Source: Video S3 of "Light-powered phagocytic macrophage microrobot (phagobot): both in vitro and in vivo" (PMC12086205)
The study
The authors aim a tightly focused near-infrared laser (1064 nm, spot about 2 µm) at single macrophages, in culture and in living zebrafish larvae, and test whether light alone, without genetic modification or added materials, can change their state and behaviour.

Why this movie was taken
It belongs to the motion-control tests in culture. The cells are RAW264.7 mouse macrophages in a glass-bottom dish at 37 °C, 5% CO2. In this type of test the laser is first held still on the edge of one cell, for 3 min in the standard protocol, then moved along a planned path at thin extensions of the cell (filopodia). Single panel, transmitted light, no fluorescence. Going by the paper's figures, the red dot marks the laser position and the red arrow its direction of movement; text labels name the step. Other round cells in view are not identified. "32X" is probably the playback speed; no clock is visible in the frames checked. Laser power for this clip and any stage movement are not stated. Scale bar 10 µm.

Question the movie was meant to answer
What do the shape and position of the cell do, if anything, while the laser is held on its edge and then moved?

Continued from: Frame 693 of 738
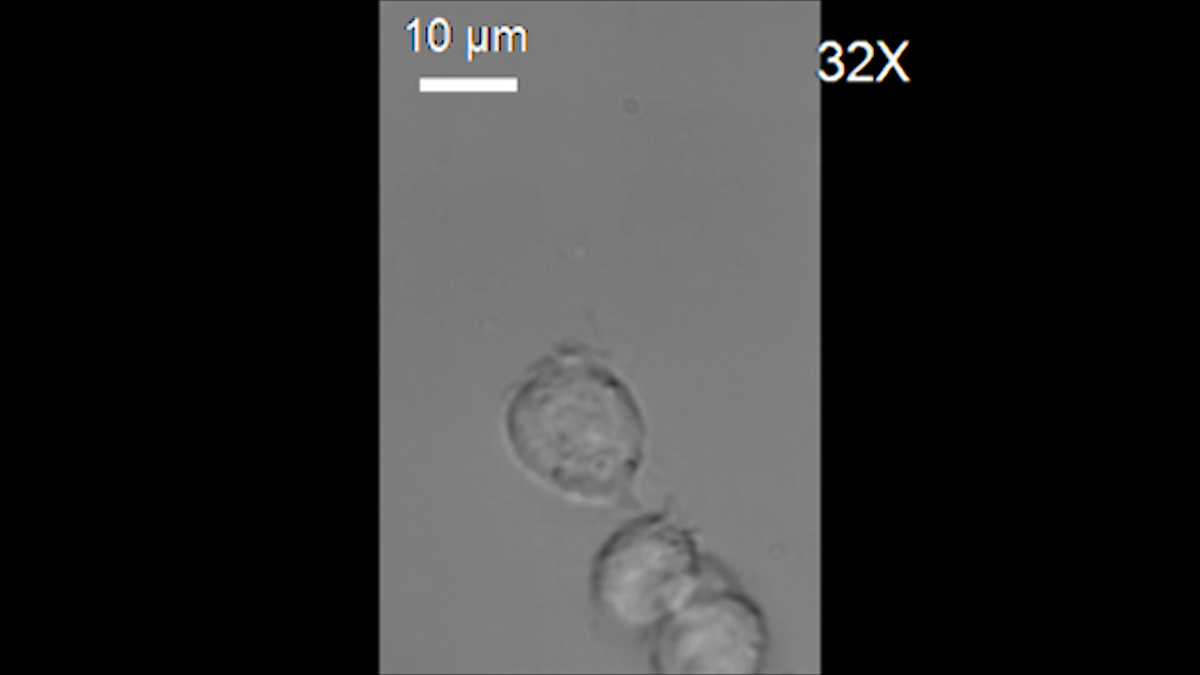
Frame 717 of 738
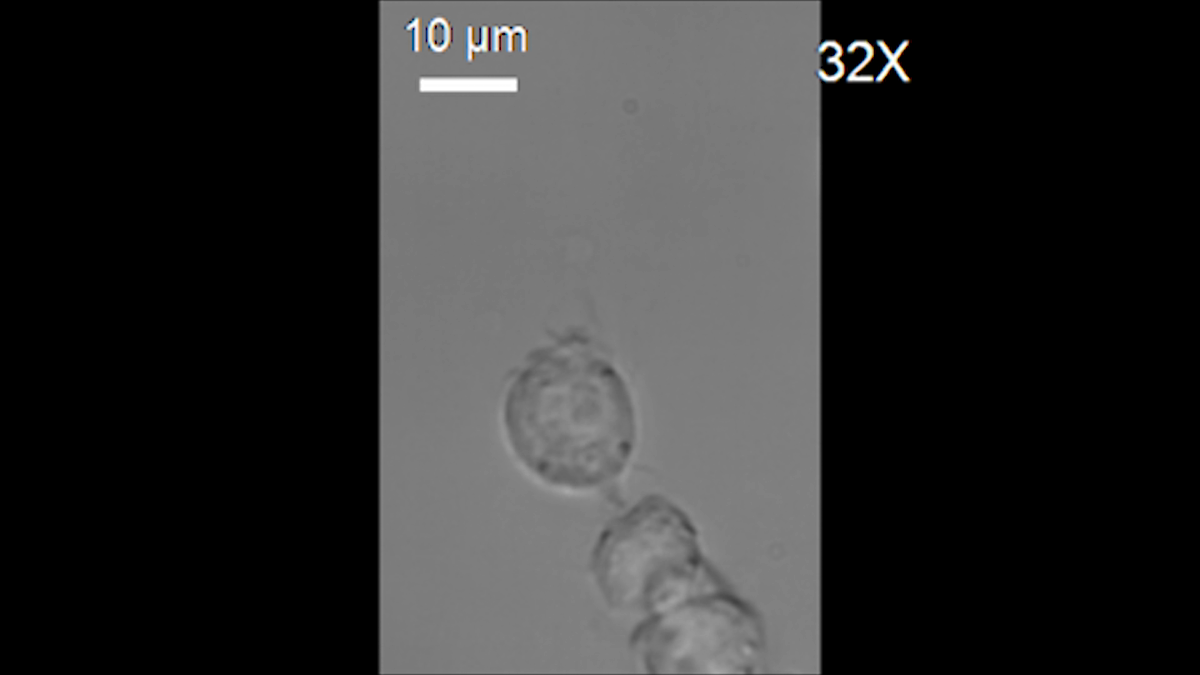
With no laser marker present, the macrophage keeps its thin front but does not crawl into it. Its body rounds up and slips about 1 µm away from the neighbour, with the old-front folds. A faint speck on the glass shifts no more than about 0.1 µm, so this is a real slip of the cell and it continues the slow retreat seen since the process formed. The flared foot stays nearly level but moves about 1-1.5 µm sideways as its stalk narrows, which fits a process stretched by cortical tension and only loosely anchored.

The neighbour again advances more, by about 2 µm, and its pointed margin gradually becomes a broad dome, probably as cortex and cytoplasm fill in behind its spikes. Early on, a fine curved fibre runs from the macrophage's front corner toward the neighbour's spike. After frame 705 the spike disappears and only a short strand remains on the macrophage, so both cells probably contributed thin extensions, though refocusing affects their visibility. The foot now lies close to the neighbour's flank, but adhesion between the cells remains unproven, and the body's direction still gives no sign of lasting guidance.

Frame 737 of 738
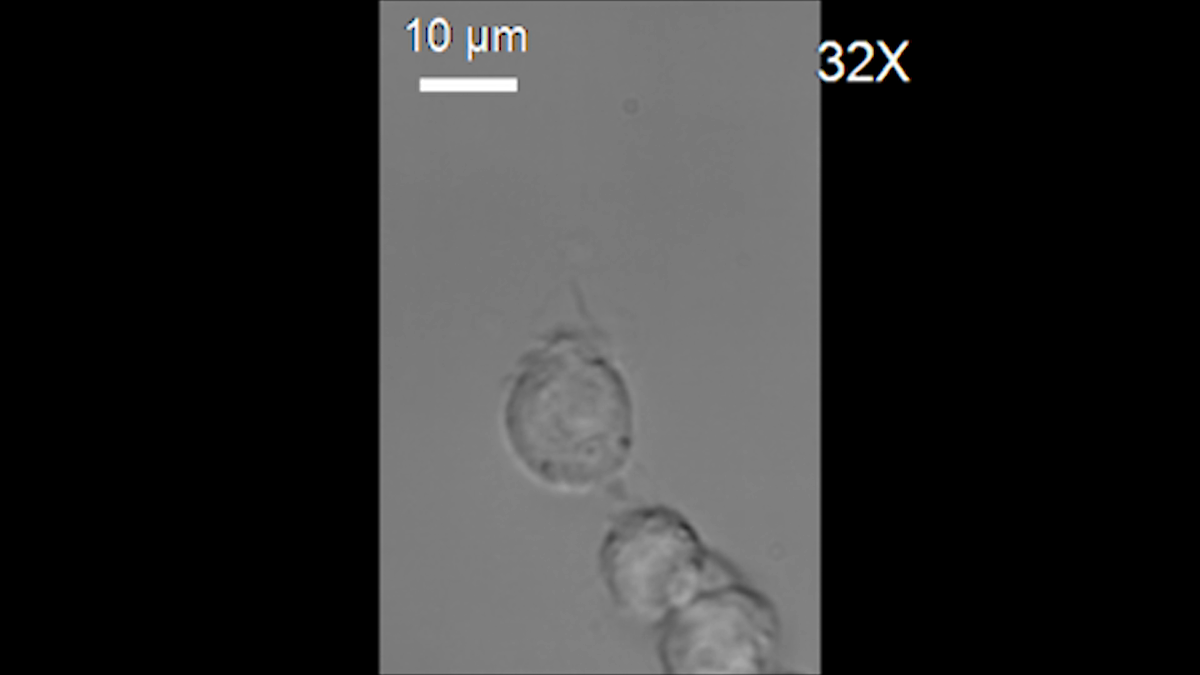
The neighbour draws back before any firm junction forms, and the macrophage keeps its thin front without crawling into it. By about frame 727 the neighbour's near margin has retreated roughly 1 µm and rounded, probably as cortical tension overtakes protrusion. The macrophage's body also slips about 0.5 µm further away, the foot shortens slightly, and a narrow gap now separates it from that flank. A faint speck on the glass stays put, so drift does not explain the separation, although the lower neighbour slides about 3 µm sideways and may drag its partner. Any contact was probably brief or weak.

At the opposite pole, a straight fibre about 5 µm long becomes clearer beyond the old-front folds, on the side the body is slipping toward. It was faintly present before, so gradual refocusing of a retraction fibre is as likely as a growing filopodium; either way, the cell still shows no single, fully resolved front.

The laser marker is absent to the end. Across the movie, the macrophage crawls repeatedly, but many steps are unmarked or off the arrow, so light guidance remains plausible but undemonstrated here.

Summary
A macrophage crawls by pushing out actin-filled membrane, anchoring it and drawing its body after it with actomyosin; these molecular steps are inferred from other cells. At frame 73 the cell already had a protrusion at the marked edge. Its body moved 1.5-2 µm into it by frame 105, then slewed and partly slipped back (147-189). The marker reappeared at the former rear by frame 191, with the arrow roughly reversed. The cell moved about 2 µm that way by 261, faster after the marker vanished, then built a thin new front and stepped into it without a marker (265-369). A broad lobe grew by 413 and closed by 487; another unmarked step followed by 573. Specks fixed to the glass barely moved throughout, so this is crawling and not dish drift. From 611 the front dwindled to a knob, then extended a thin process toward a neighbour (631-693), while the body slipped back about 3 µm and the cells separated slightly by 737. The body reached about 15 µm behind its frame-73 position near 611 and ended about 13 µm behind it. Real times are uncertain because no clock is shown.

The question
Partly. The cell changes shape and moves: after a brief first step along the arrow (73-105), it reverses and travels about 15 µm in roughly the second arrow's direction (191-573). That reversal is the best evidence for guidance. Against it, the cell had begun to slip back before the second marker appeared, only about 3 of those 15 µm fall while a marker is shown, the lobe's lamella existed before the marker returned and the lobe pointed off its arrow (369-413), and the body slipped away from the last arrow (611-737). A response that outlasts the light could reconcile these: in another clip of this study, clear spikes grow at the lit edge after the laser is labelled off, and near-infrared-guided growth cones and fibroblasts also keep their direction after switch-off (PMC9954793). In each marked spell the marker stayed fixed, and it was placed anew at a cell edge or front base for the next; no stationary hold was identifiable. Lasting light effects, spontaneous crawling and attraction to neighbours all remain possible. The neighbours here are too loosely held to serve as controls. Unilluminated controls and repeated, randomised directions would be needed.

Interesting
1. The old front never dissolves; its folds ride behind the cell from about 315 to 737. It may have become a uropod-like rear. Persistence is clear, but that identity is a guess. Imaging Rac activity, myosin and ezrin through the reversal would test it.

2. Two faint specks come into view on the glass as the cell moves off them (by about 311 and 501) and then stay fixed, and fibres trail from its rear. The cell may leave membrane behind, perhaps retraction fibres or migrasomes. I have low confidence, since debris already under the cell would look the same. A membrane dye with tetraspanin-4 labelling, compared with the glass before the cell arrives, would test it.

3. The macrophage and neighbour extend thin processes toward each other, then separate (631-737). This could be contact sensing or chemoattraction, or coincidence between loosely attached cells; confidence is low. Differently labelled membranes would establish contact, while varying neighbour distance, with and without laser, and blocking candidate attractant receptors would test attraction.

